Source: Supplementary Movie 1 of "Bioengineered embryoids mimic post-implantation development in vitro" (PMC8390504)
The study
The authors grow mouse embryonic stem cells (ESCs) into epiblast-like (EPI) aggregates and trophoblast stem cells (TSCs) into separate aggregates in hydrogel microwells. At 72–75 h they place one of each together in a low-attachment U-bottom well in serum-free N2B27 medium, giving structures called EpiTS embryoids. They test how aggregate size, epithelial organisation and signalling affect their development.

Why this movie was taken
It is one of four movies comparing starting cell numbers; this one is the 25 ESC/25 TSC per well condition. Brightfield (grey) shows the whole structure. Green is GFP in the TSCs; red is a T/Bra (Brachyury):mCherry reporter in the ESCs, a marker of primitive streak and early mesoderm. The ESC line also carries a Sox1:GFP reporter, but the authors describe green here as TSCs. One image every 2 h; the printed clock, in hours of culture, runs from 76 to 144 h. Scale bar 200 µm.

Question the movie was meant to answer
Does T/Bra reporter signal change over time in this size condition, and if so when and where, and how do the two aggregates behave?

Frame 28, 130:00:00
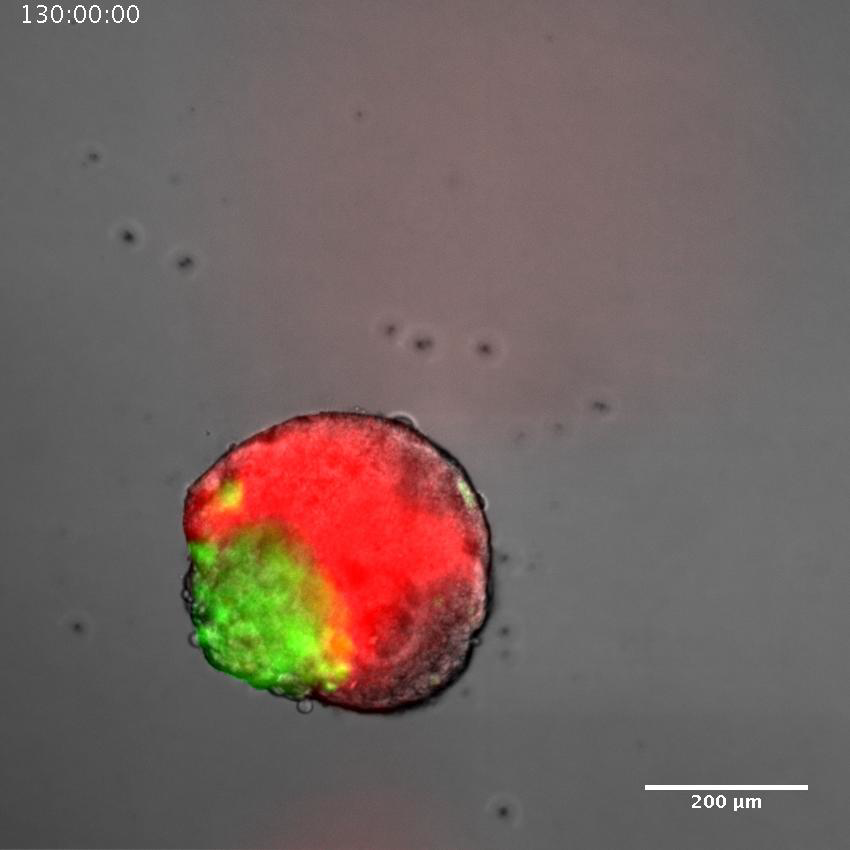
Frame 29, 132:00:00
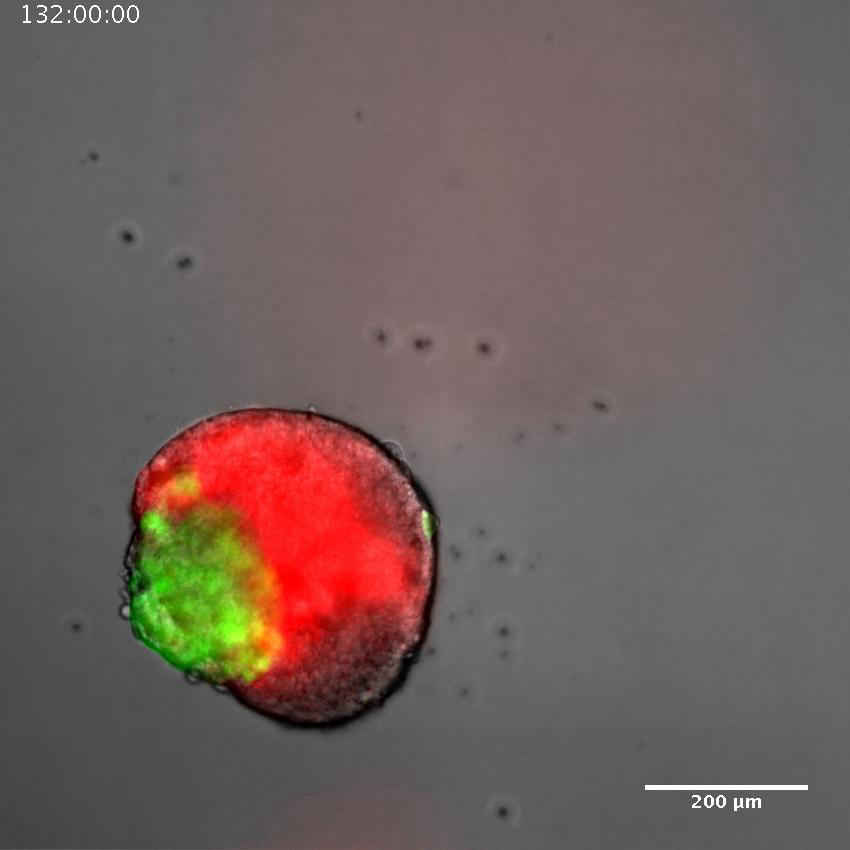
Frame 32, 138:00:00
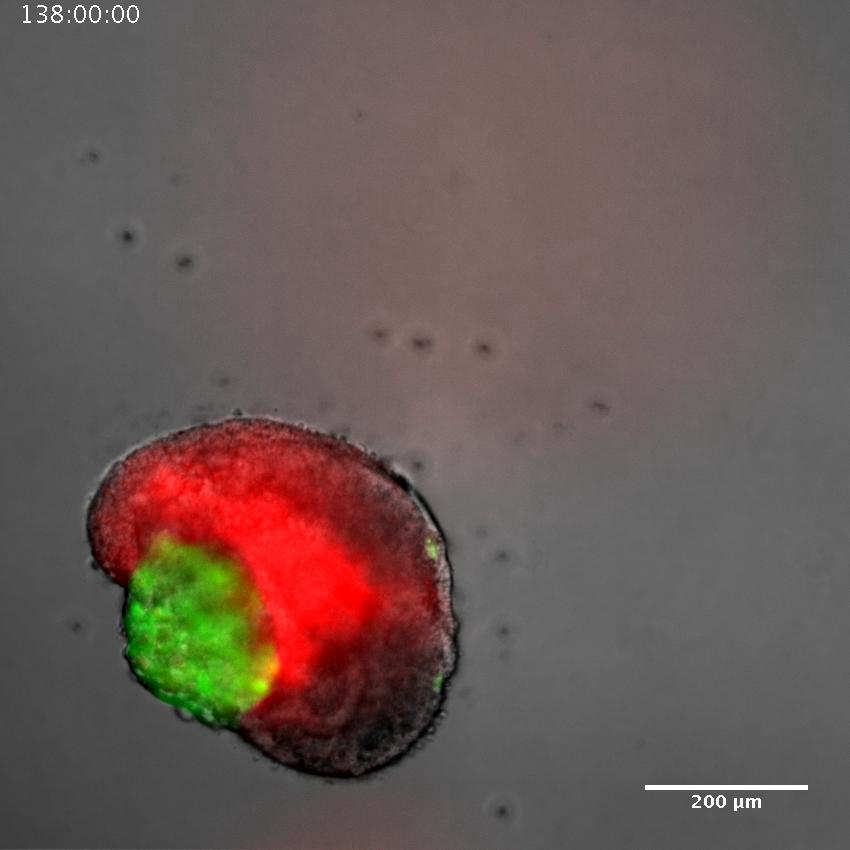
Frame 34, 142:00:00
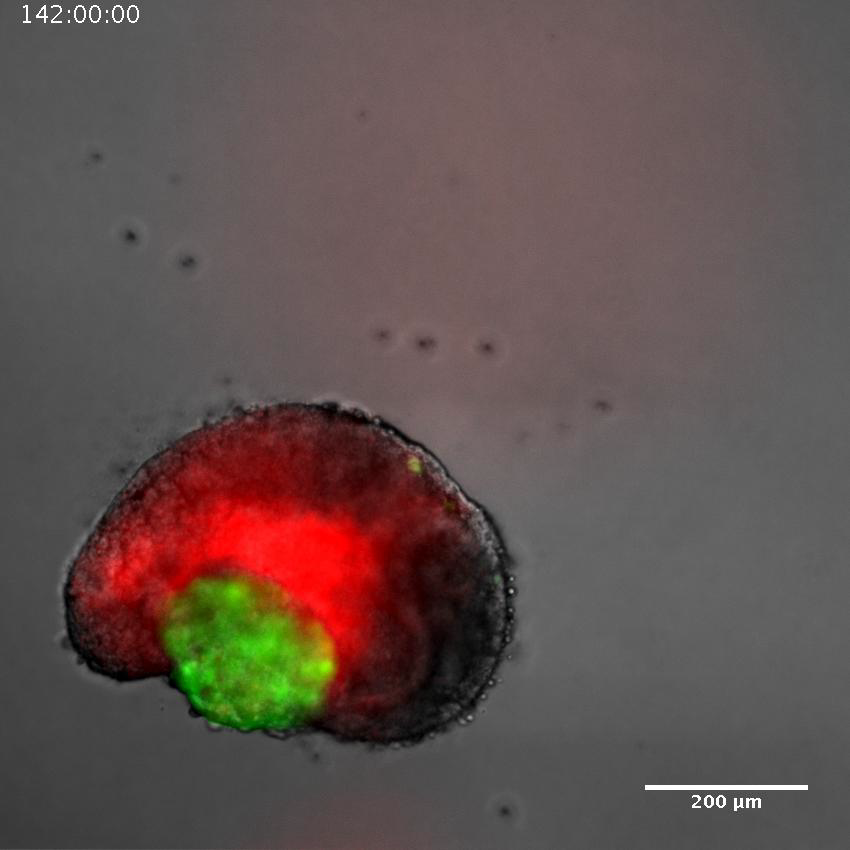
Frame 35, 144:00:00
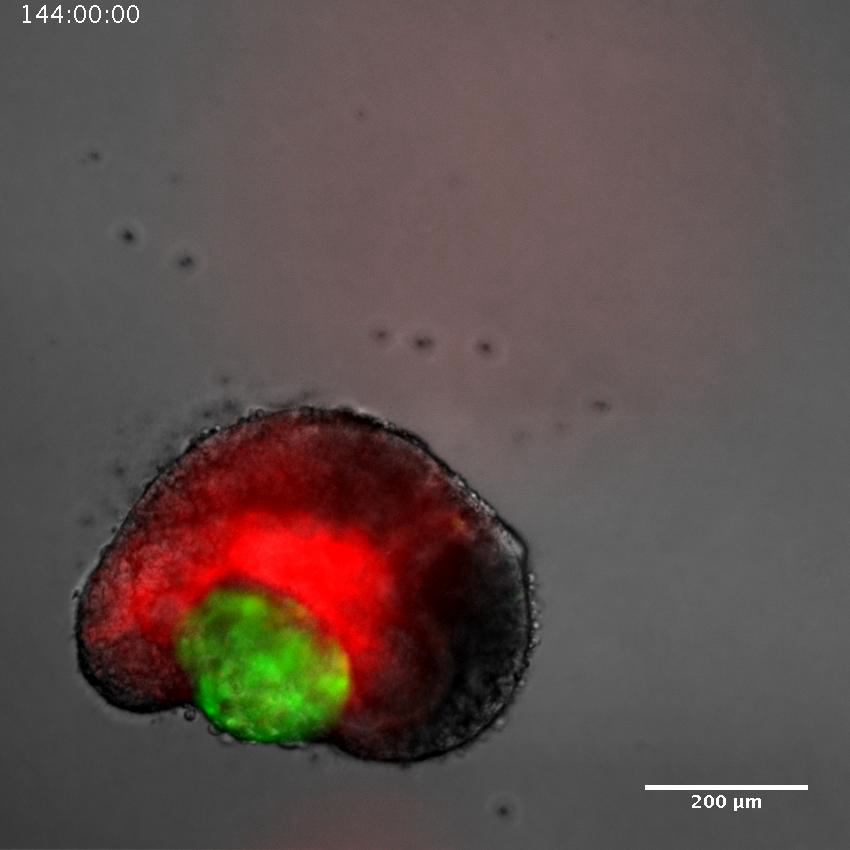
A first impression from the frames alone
The EPI tissue elongates across the EPI-TSC axis, with T/Bra in the middle and not at a tip. Seen: a nearly round body becomes bean-shaped, about 570 µm long by 144 h. Both EPI ends jut past the TSCs, which sit in the concave side, and the long axis runs roughly across the line joining the two tissues. Strong T/Bra occupies the centre against the TSCs while both tips are dim. Known: elongating gastruloids usually carry T at one growing pole. Inference: the TSC mass may act as a mechanical anchor or signal source that makes extension two-ended or bends a single axis around it. Unequal growth around a non-growing TSC lobe could also cause bending without any organised axis.

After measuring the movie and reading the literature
Stem-cell embryoid lengthens sideways around its trophoblast lobe
In this one embryoid the embryonic part grows into a bean around a trophoblast lump that stays the same size, while the mesoderm marker shrinks to a central band; the two ends differ in marker level, and the source paper's own figure shows the same shape.

What cannot be tested comes first. There is one embryoid per movie, one projected view, no cell tracking and no inert-lobe control, so cause is open. The growth test I could run did not favour simple extension from a T/Bra pole.

In 1 of 1 embryoid the body becomes a bean around its trophoblast lobe. From 126 to 144 h the aspect ratio rises from 1.04 to 1.30, stable over four segmentation thresholds. The embryonic area doubles and the trophoblast area does not change appreciably. The long axis settles 61-74° from the line joining the two tissues, though caliper angles go down to 45°. Between 132 and 140 h both sides reach out about 40 µm further and the front 17 µm. By 144 h, after a view change, the T/Bra-free side has gained 68 µm and the T/Bra-weak side 47 µm.

The claim that both ends are alike is wrong. Mean T/Bra signal in the outer 60 µm is 17 against 128 at 132 h, and 0 against 36 at 144 h. T/Bra is brightest in the middle because a broad domain shrinks, from 57,000 to 37,000 µm².

The best reading is one polarised axis, enlarging mostly by growth and curving around a passive side-attached lobe (about 60%). Growth with no organised axis (20%) and true two-ended extension (15%) remain. The full pattern repeats in 1 of 5 other movies opened, Movie 5; in 3 of 5, T/Bra lies at or near one end.

The paper largely contains this. Three of four later T/Bra panels in Fig. 4a,b show trophoblast on the concave side with central T/Bra and dark or dim ends. The text reports embryonic growth without trophoblast growth, T/Bra decline with elongation, and elongation of non-epithelialised aggregates without trophoblast, so an anchor is not required for lengthening. A fused-aggregate model with no trophoblast also bends into a bean (PMC8172561). The angle itself I did not find stated; the supplementary figures were not available and Movie 6 was not opened.

A caution for follow-up: subtracting the trophoblast leaves a crescent whose longest path is transverse even in a round body (86° at 126 h). Only whole-body or 3D axes can test direction.

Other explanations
1. Unequal growth round a passive lobe, no organised axis needed: about 20%. For: EPI area doubles, final aspect ratio only about 1.3, and both sides advance almost equally to 140 h. Against: stable end-to-end T/Bra difference; sides advance more than the front.
2. True two-ended extension from a central T/Bra zone, set by TSC anchorage or signal: about 15%. For: both sides advance; T/Bra central. Against: ends are molecularly unequal (0 against 36); non-epithelialised aggregates elongate without TSCs; T/Bra is near one end in 3 of 5 other movies.
3. Tilt, projection or thickness makes T/Bra look central: about 5%. For: single view, reorientation near 33-34, and the extra advance of the T/Bra-free side falls there. Against: pattern already present in frames 29-33; the dark end is thick tissue with almost no red.
4. Saturation or segmentation artefact: under 2%. Results hold at four thresholds.

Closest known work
Nearest: PMC8390504 (source, opened). Same structure, same geometry pictured in Fig. 4. Left as new: only the measured oblique-to-transverse angle, and the advance of both sides, in 1 embryoid. It replaced TSCs with beads, but the passages read report T/Bra, WNT and TGF-β, not elongation direction.
PMC8172561 (opened): a fused ESC aggregate plus BMP4-instructed ESC aggregate elongates and bends into a bean from day 5.5; Bra posterior. Bean shape without trophoblast, so TSCs are not needed for such bending.
PMC5702072 (opened): gastruloids put T/Bra at one end and elongate; long early WNT activation can give several axes, only some T/Bra-positive. No TSC lobe.
PMC13752376 (opened): free-floating gastruloids make one posterior axis, laminin-attached ones several. A substrate, not a lobe.
PMC10866519 (abstract only): gastruloid shapes fit convergent extension.

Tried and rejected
TSC-subtracted longest EPI path as an angle measure: rejected, since a round embryoid at 126 h already scores 86°. Automatic outlines of Movie 2 (scratch, debris), Movie 5 (debris halo) and main frames 20-22 (debris): rejected after viewing overlays. My first draft's wording that flanks advance equally, +77 µm each, came from sectors that mix in the late view change; frame-by-frame reach replaces it. A folder 'other3' could not be viewed and was not used. Searches found nothing closer on TSC-anchored or two-ended elongation.

